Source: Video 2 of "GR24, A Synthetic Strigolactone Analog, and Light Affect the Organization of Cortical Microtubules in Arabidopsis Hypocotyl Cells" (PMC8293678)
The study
The authors grow wild-type (Col-0) and strigolactone-insensitive max2-1 Arabidopsis seedlings in light/dark cycles or in constant darkness, with or without the synthetic strigolactone GR24 or the strigolactone biosynthesis inhibitor TIS108, and examine hypocotyl growth and cortical microtubules.

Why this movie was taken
It is one of a series of time-lapse recordings used to measure microtubule dynamics from kymographs. It shows epidermal cells in the middle part of the hypocotyl of a living, dark-grown (etiolated) Col-0 seedling, grown for 4 days on medium with 3 µM GR24. Green is GFP-MBD, a marker that binds microtubules. Structured illumination microscopy, single panel. The printed clock runs from 0 to 288 s over 20 frames, so about 15 s per frame if evenly spaced; the paper gives about 0.4 frames per second for acquisition, so the file may be subsampled. Scale bar 10 µm. The coloured strip at the left edge is not explained.

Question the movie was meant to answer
How do individual or bundled cortical microtubules behave over time in these cells, and do their ends change position?

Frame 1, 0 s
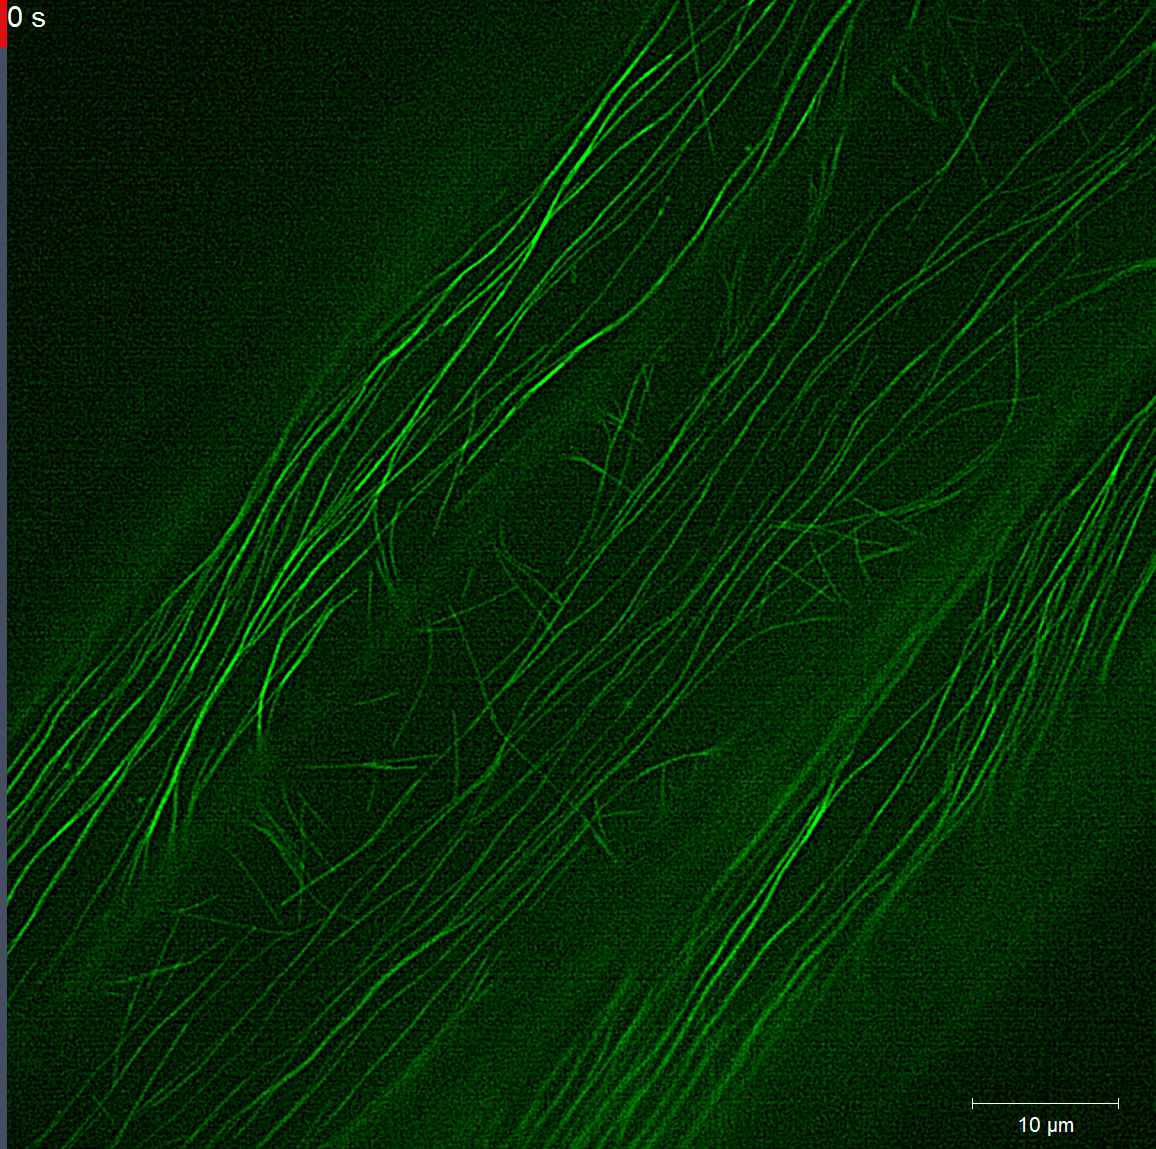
Epidermal cells of the hypocotyl keep their microtubules pinned under the plasma membrane, where they guide cellulose synthase and so bias the direction in which the wall yields. These arrays have no central organiser: microtubules typically arise on or beside existing ones, grow and shrink mainly at their plus ends, lose subunits slowly at their minus ends, and align or bundle when they meet at shallow angles. GFP-MBD decorates the whole polymer, so it should reveal ends lengthening or retreating, though it does not mark polarity and can itself stabilise microtubules somewhat. The movie asks how mobile those ends are in a dark-grown seedling exposed to GR24.

At the start, parts of three neighbouring elongated cells are in view, and most of their microtubules run nearly parallel to the cells' long axis. Brighter strands that split and merge, especially in the two flanking cells, are probably bundles. The middle cell carries finer, dimmer strands, plus short microtubules at scattered angles, mostly near its side margins; these may be newer or not yet aligned. Longitudinal arrays often accompany slowing elongation in other hypocotyl studies, but one frame shows neither growth rate nor dynamics, and cannot attribute this order to GR24.

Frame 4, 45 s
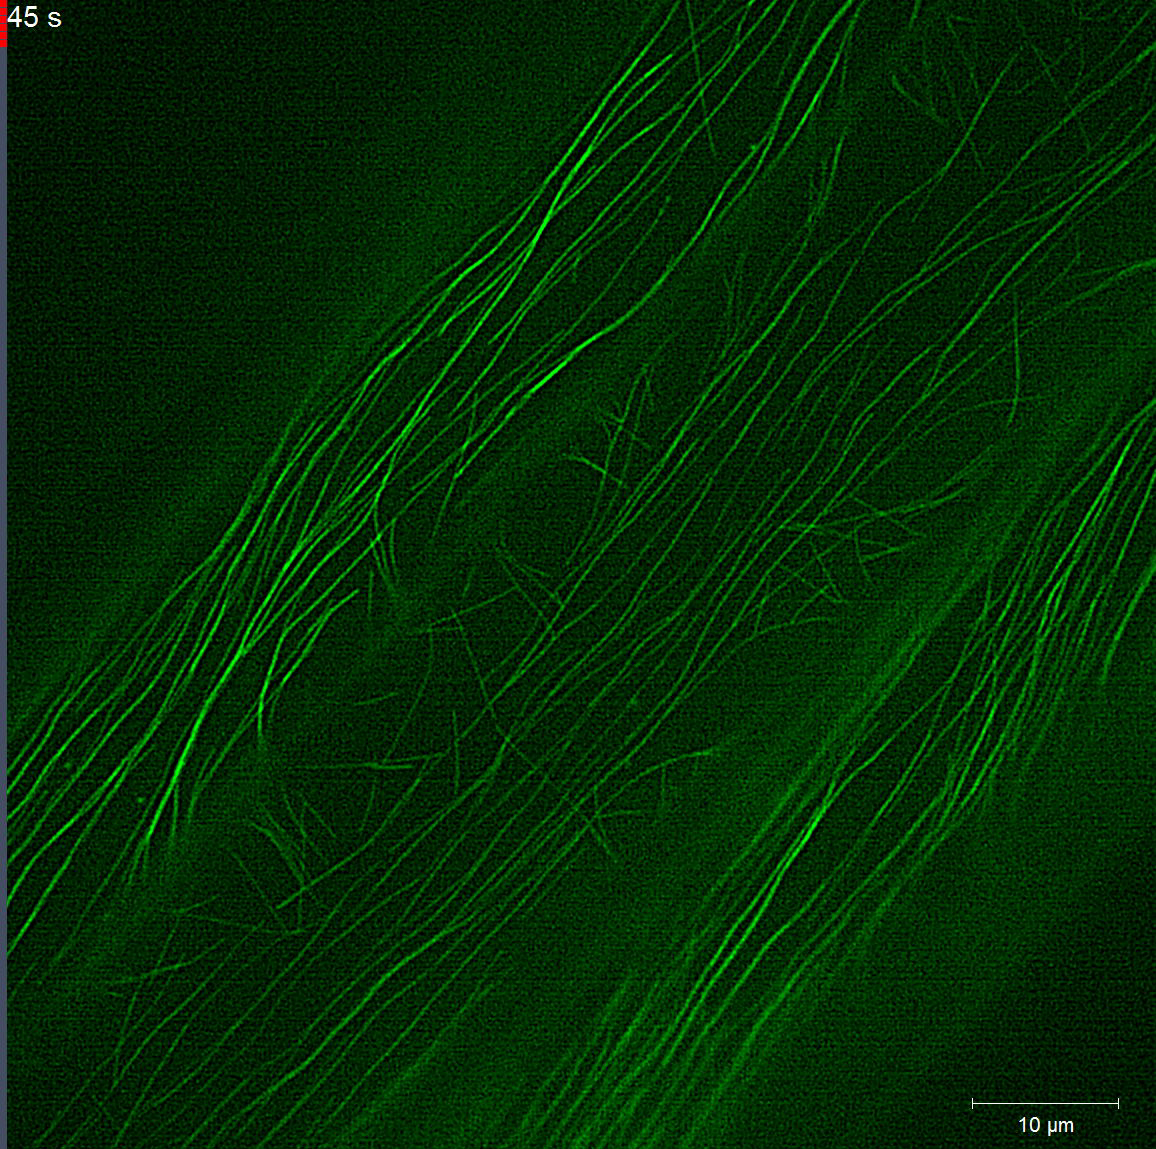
The cells keep the course of their arrays over these 45 s, while many microtubule ends already grow slowly or shrink fast along those tracks. In the first flanking cell, thin ends deep in the array creep forward by 1 to 2 µm, some toward one cell pole and some toward the other. At the same time, several strands lose 4 µm or more of polymer within 15 to 30 s, some leaving a dimmer partner in place. Slow gain and abrupt loss are the signature of plus-end dynamic instability. The opposite headings suggest mixed polarity, though GFP-MBD cannot confirm it. A short bundle at the inner margin barely moves at either end, so its tips may be paused or stabilised.

In the middle cell, one microtubule that curved along a side margin loses part of its length, and a short one lengthens by about 1 µm. Shrinkage is likely, though a segment leaving the focal plane would look alike. Many short, oblique microtubules persist without realigning, which weakens my suggestion that they are new.

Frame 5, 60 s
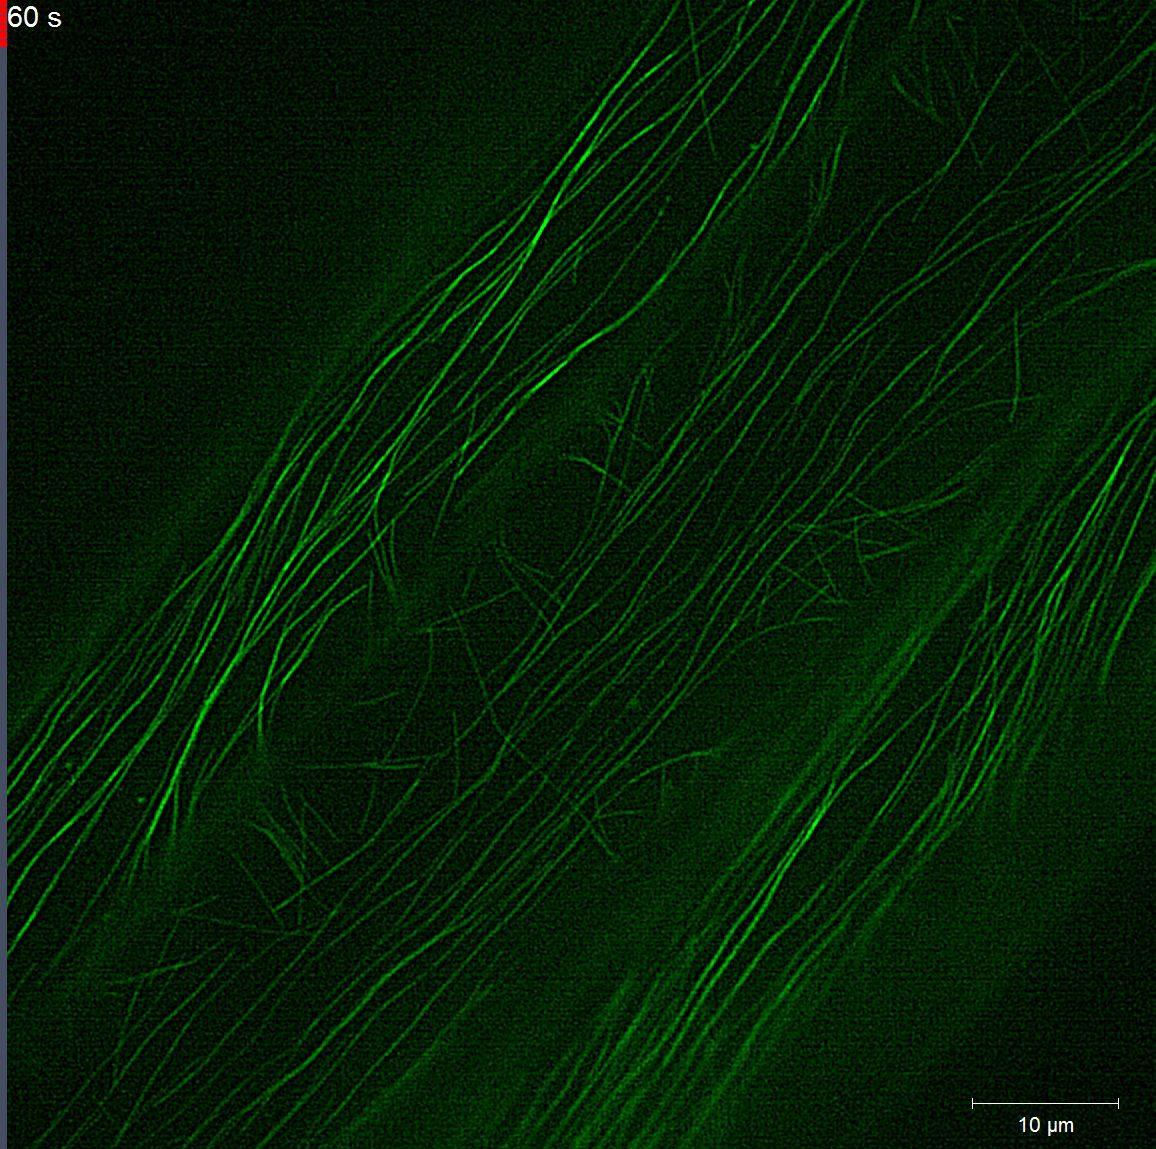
The cells keep the layout of their arrays over these 15 s while individual ends continue to grow. In the first flanking cell, the short bundle's free end, pointing along the cell axis, advances by roughly 0.7 µm and almost touches a microtubule lying across its path, while its margin-side end stays put. Three ends deeper in the array each gain about half a micrometre, some in the opposite direction, so tissue drift is an unlikely cause. Two of them had been advancing at a similar pace before, so about 2 µm per minute is probably steady plus-end growth; one filament sliding along another would look similar.

Other strands in this cell, and a few in its neighbours, dim or disappear over 2 to 6 µm in the same 15 s. Loss is therefore several times faster than gain, as expected after catastrophe, although focus could contribute to the faintest cases. Most short oblique microtubules in the middle cell persist in place, so their lattices are probably well anchored to the membrane.

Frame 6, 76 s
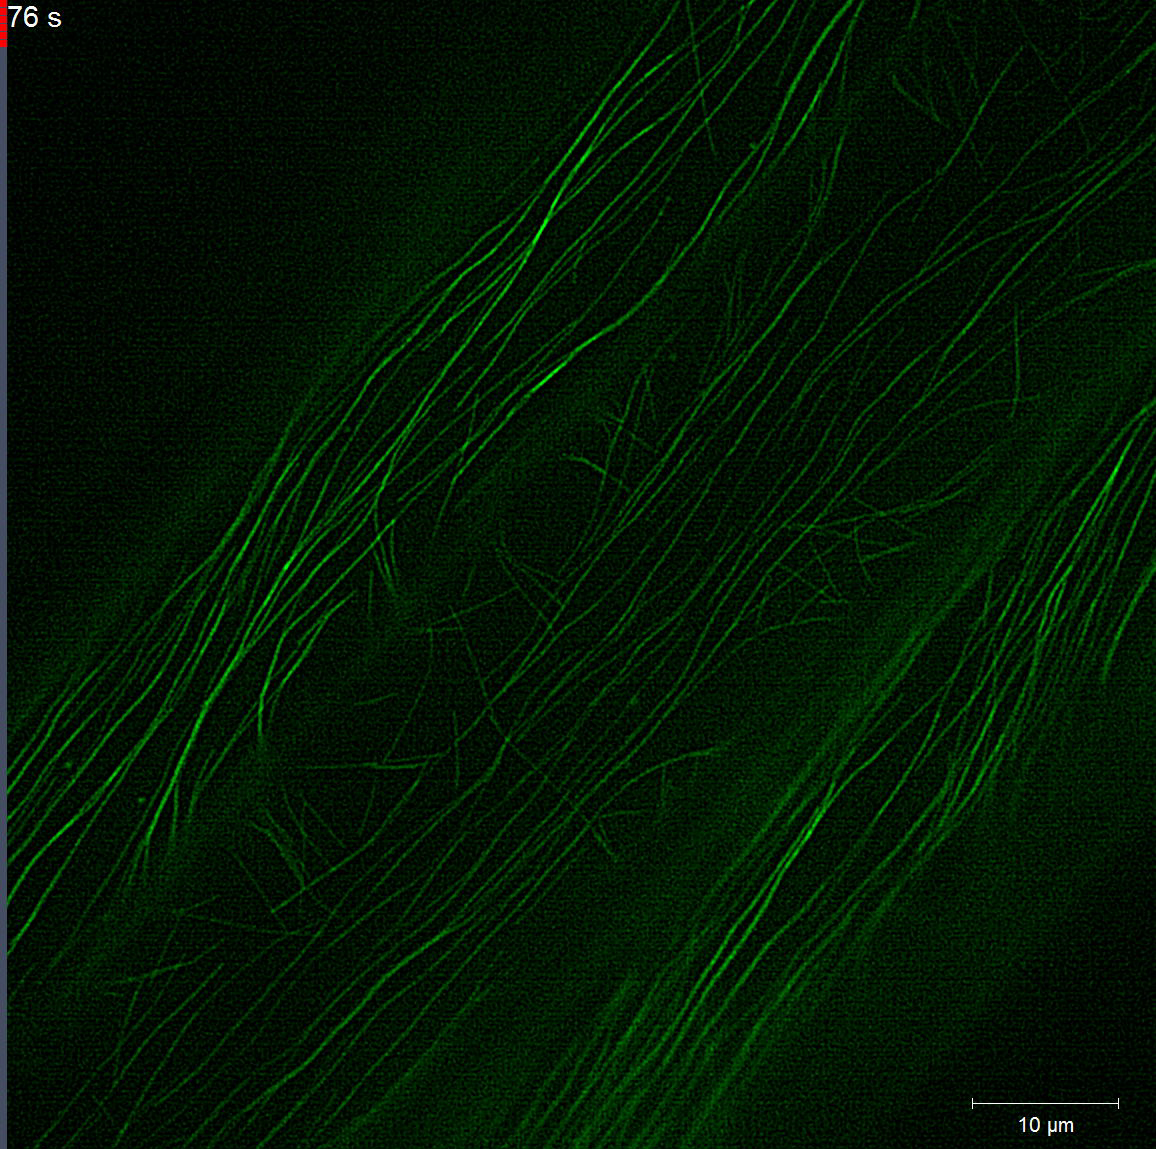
The cells continue to remodel individual microtubule ends inside arrays that hold their course. In the first flanking cell, the short bundle's free end, which had nearly reached a microtubule lying across its path, pulls back by about 1 µm, while its margin-side end stays put. In other Arabidopsis work, growing ends that meet another microtubule often undergo catastrophe (PMC4715342); an encounter could explain this retreat, though one filament sliding back would look similar.

An outer strand in the same cell loses about 2 µm or more from its tip in these 15 s, while several deeper ends keep gaining 0.5 to 0.7 µm each, some toward the opposite cell pole. That is 2 to 3 µm per minute, a steady plus-end growth rate. Gain in small regular steps and loss in single large ones fits dynamic instability better than slow back-and-forth sliding.

Most short oblique microtubules in the middle cell remain in place.

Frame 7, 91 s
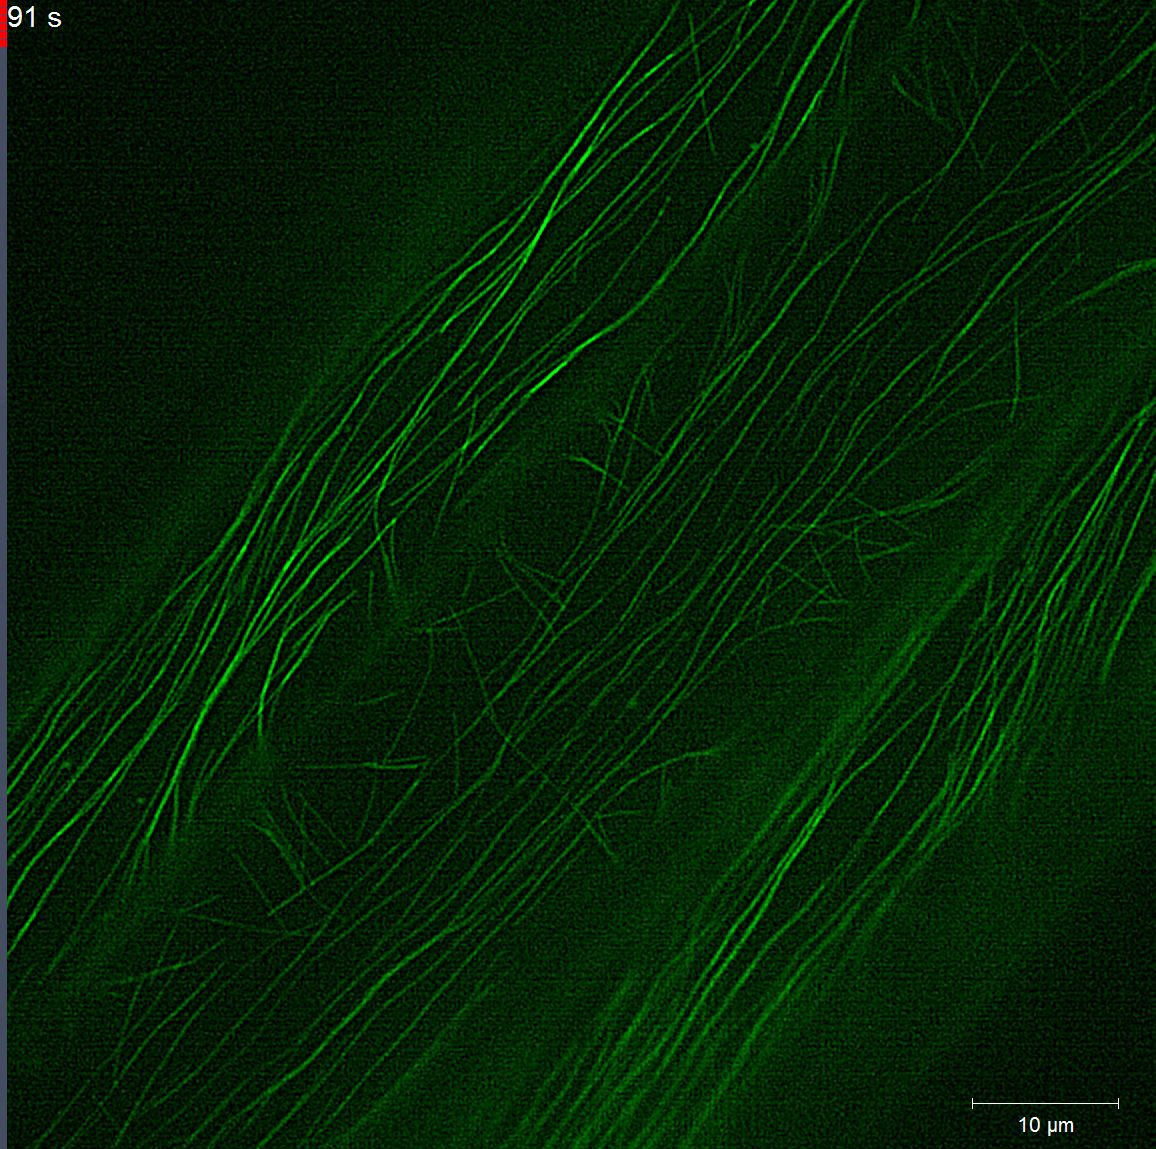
The first flanking cell is now losing polymer from several microtubule ends while its array keeps its course. Near its outer side, the filaments running beyond a brighter strand disappear over about 3 µm, so the strand now stops abruptly. Deeper in the array, a strand that had run up to the curved microtubules at the inner margin retreats by about 3 µm toward the same pole. A third, closer to the inner margin, loses about 2.5 µm in the opposite direction.

These losses, roughly 10 µm per minute or more, far exceed typical minus-end loss and probably reflect plus-end depolymerisation. A dimmer filament persists along two of the paths, so one member of a bundle probably shrank past partners that stayed; severing remains possible. The opposite directions suggest mixed polarity, though GFP-MBD cannot confirm it.

Other ends in this cell keep growing by about half a micrometre, so the losses are not a cell-wide response. In the middle cell, a short, nearly transverse microtubule shortens by about 1 µm. The short bundle's free end holds still, consistent with a pause after its retreat.

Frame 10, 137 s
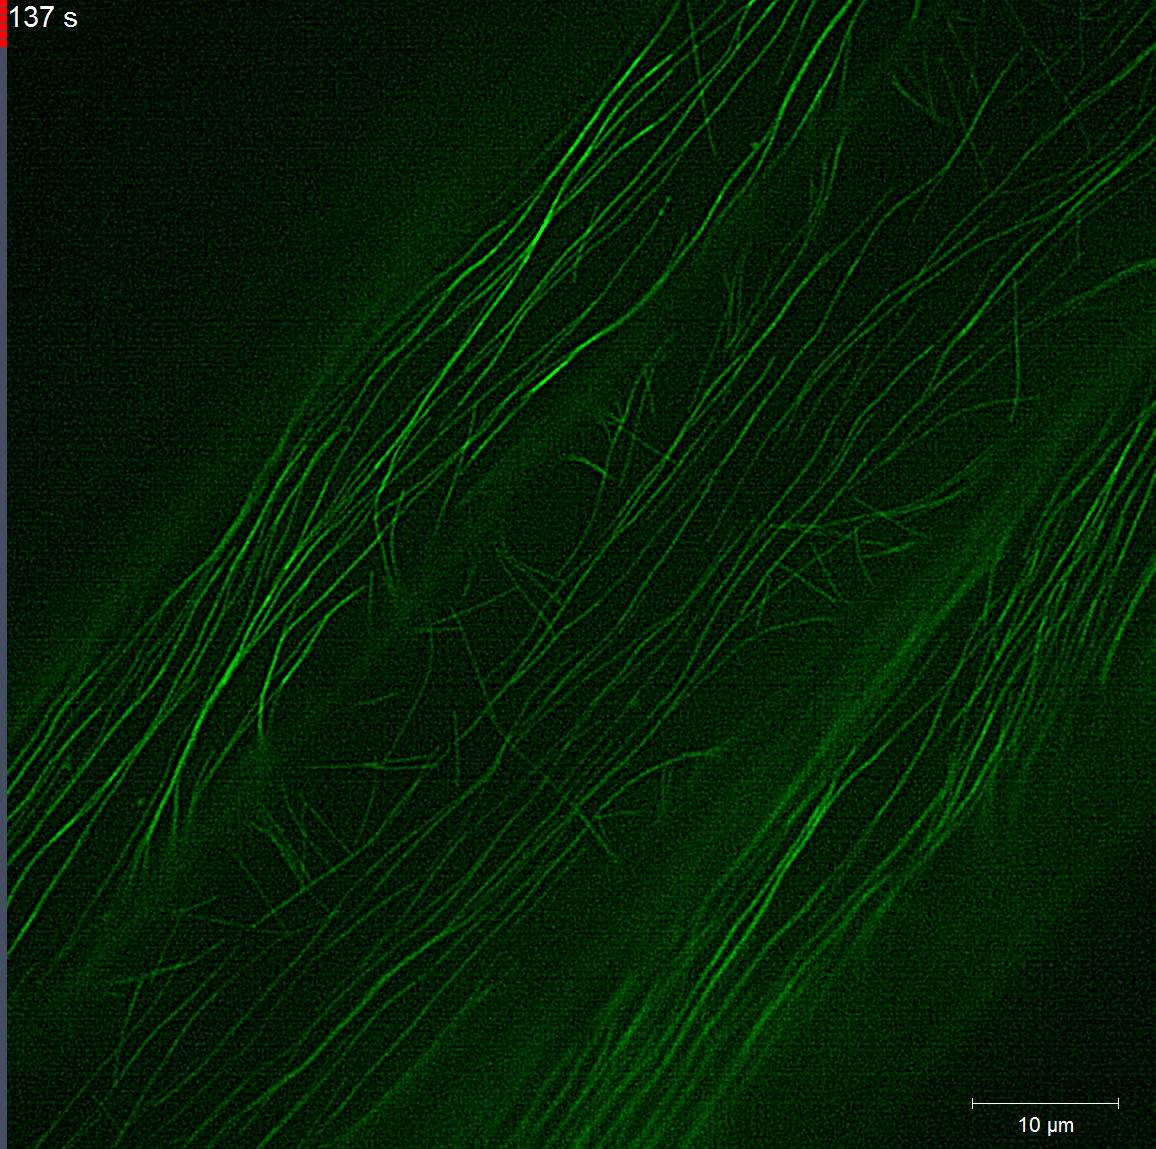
The first flanking cell shows growth ending in catastrophe on several tracks while its array keeps its course. A deep end continues its steady advance of nearly 2 µm per minute until about 106 s, then loses more than 3 µm within the next 15 s. The outer strand that had stopped abruptly falls back by a further 3 to 4 µm by 121 s, then begins to creep forward again, probably after a rescue. Another growing end reaches the curved microtubules near the inner margin by about 121 s and stops there. The short bundle's free end regains roughly 0.7 µm after its pause.

In the other flanking cell, a thin single microtubule lengthens at about 5 µm per minute until 121 s, so growth rates differ between ends.

In the middle cell, one microtubule in the crossed cluster near the far margin loses about 3 µm, a bright oblique one loses about 1.5 µm, and the nearly transverse one regains about 1 µm. Most of their neighbours stay put, so turnover remains local and unsynchronised.

